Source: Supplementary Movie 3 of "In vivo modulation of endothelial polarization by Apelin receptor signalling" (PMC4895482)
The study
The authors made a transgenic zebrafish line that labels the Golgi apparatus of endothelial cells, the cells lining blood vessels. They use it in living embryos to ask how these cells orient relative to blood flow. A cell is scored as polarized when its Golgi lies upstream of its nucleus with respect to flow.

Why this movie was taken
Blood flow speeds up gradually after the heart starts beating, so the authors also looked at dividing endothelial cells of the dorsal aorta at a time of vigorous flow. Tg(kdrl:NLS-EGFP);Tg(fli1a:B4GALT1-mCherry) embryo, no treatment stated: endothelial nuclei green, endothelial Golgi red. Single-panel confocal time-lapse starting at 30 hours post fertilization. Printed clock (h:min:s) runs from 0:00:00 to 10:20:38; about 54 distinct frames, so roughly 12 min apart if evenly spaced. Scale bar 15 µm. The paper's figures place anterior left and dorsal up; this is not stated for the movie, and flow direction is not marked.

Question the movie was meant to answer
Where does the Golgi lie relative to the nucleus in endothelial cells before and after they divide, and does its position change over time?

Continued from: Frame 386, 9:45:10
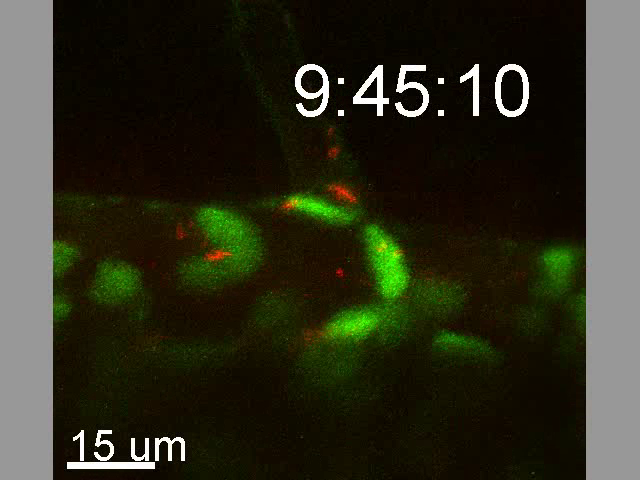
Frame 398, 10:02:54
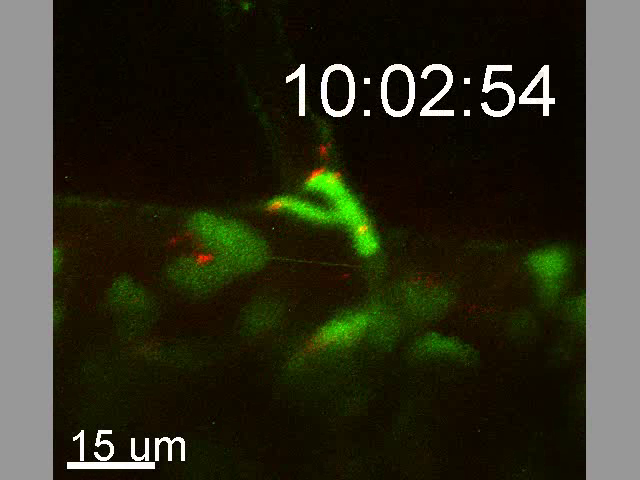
The deep tailward cell is driving its nucleus up into the mouth of the intersegmental vessel, the fastest nuclear move here for some time. The nucleus stretched from about 13 to 18 µm. In under 18 minutes its leading end travelled about 10 µm beyond the 2–3 µm headward drift, and its rear somewhat less. It now lies beneath the bright vessel-base Golgi, which caps its leading tip and itself moved only a few micrometres, so this Golgi probably belongs to the deep cell, as I first suggested, rather than to another. A nucleus catching up with a forward Golgi fits this cell's earlier alternating steps. A dim Golgi piece now lies over its trailing third, evidently overtaken.

The tailward daughter keeps its Golgi at the headward tip, both moving roughly with the tissue, so its presumed upstream polarity has held for another 18 minutes. Around the headward daughter, the nuclear notch became shallower while the Golgi stayed headward; overlap still prevents assignment.

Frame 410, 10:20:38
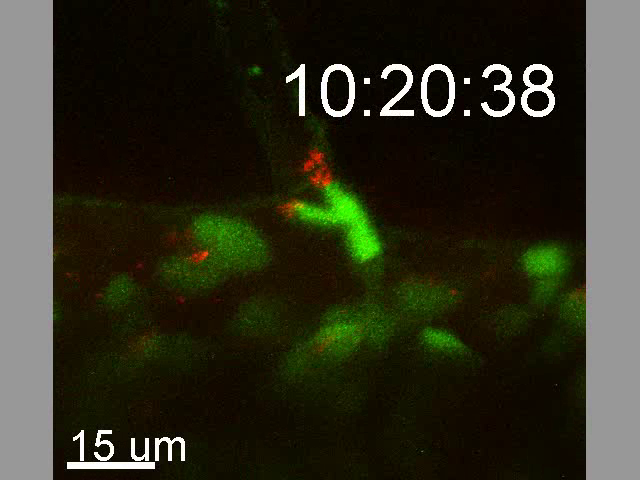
The tailward daughter ends the movie with its Golgi still headward of its nucleus, nearly three hours after that nucleus re-formed. Nuclear tip and Golgi both drew back, by about 4 and 2–3 µm, while neighbours barely drifted, so the Golgi now lies just beyond the tip. The presumed upstream polarity has therefore held for 35 minutes, a short test of stability.

In the deep tailward cell, the nuclear advance has stopped. The hooked leading tip withdrew about 3 µm as the nucleus became straighter and thicker, and the Golgi pieces around it were replaced by a cluster about 6 µm long ahead of the nucleus in the vessel mouth. The overtaken piece is no longer visible, so it may have rejoined this cluster, probably along microtubules, or left focus.

Around the headward daughter, the Golgi stays headward, but overlap leaves its score unresolved. Thus one daughter clearly reversed orientation; whether flow guided it remains untested here.

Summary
Aortic endothelial cells sit in flow while they move, lengthen and divide. Each keeps its Golgi near the centrosome, probably through microtubules, so Golgi position relative to the nucleus reports the cell's axis. Until about 6:30 no division was convincing: the one roof cell that twice looked rounded stayed undivided and slid beneath a brighter neighbour. Well-resolved roof cells held their Golgi headward or near mid-nucleus, while nucleus and Golgi advanced in separate, often alternating steps. The roof cell under the tailward intersegmental vessel then divided along the aortic axis: its shortened nucleus was still bounded at 6:30, NLS-EGFP had spread through the cell and the Golgi dispersed by 6:48, and the cell pinched in two at 7:05. By 7:23 the tailward daughter had rebuilt a nucleus, with a compact Golgi at its tailward tip. That Golgi stayed there at 8:16, lay at mid-nucleus from 8:52 to 9:27, and reached the headward tip by 9:45, remaining headward at 10:20. Meanwhile a deeper tailward cell sent its Golgi, then its nucleus, toward and into the mouth of that vessel.

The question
The movie answers partly. Before division the mother's Golgi ranged between mid-nucleus and the headward side (2:21:52, 5:01:26) and was never on the tailward side. Afterwards the tailward daughter's Golgi lay tailward (7:41:02, 8:16:30), then moved through mid-nucleus (8:51:57, 9:27:26) to the headward side (9:45:10, 10:20:38). So position does change, and if flow runs tailward this daughter lost upstream polarity at division and regained it about 2 h 20 min after its nucleus re-formed. The headward daughter may have kept its Golgi headward throughout, but an overlapping cell prevents a firm score. This is one clear daughter, with flow direction inferred and no no-flow control in this movie, so it cannot show that flow causes the turn.

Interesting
1. The daughters appear to begin with mirror-image Golgi positions. Division along the aorta may place centrosomes at opposite ends, forcing one daughter to turn. Confidence is moderate for the tailward daughter and low for the pair. Centrosome and Golgi imaging across many divisions, with and without heartbeat, would test inheritance and flow dependence separately.

2. The turn is as much nuclear as Golgi movement. Between 8:16 and 9:45 the surrounding tissue drifted roughly 8 µm headward; the daughter's Golgi went about 12 µm, but its nucleus hardly moved, so it slipped tailward relative to its neighbours. In cultured endothelium, flow drag pushing the nucleus downstream has been proposed to set polarity (PMC3798183), which would fit; so would a nucleus anchored while neighbours migrate. Confidence is moderate for the movement, low for the cause. Stopping the heart just after division would test it. Undivided cells also alternate nuclear and Golgi advances, so a single time point can score one cell differently from hour to hour.

3. The deep tailward cell stretched its Golgi to about 17–19 µm, then drew its nucleus after it toward the intersegmental vessel. If that vessel carries arterial flow, the Golgi leads downstream there, suggesting that migration can override flow polarity. Confidence is low to moderate, because identities overlap. Single-cell photoconversion with flow imaging would test it.

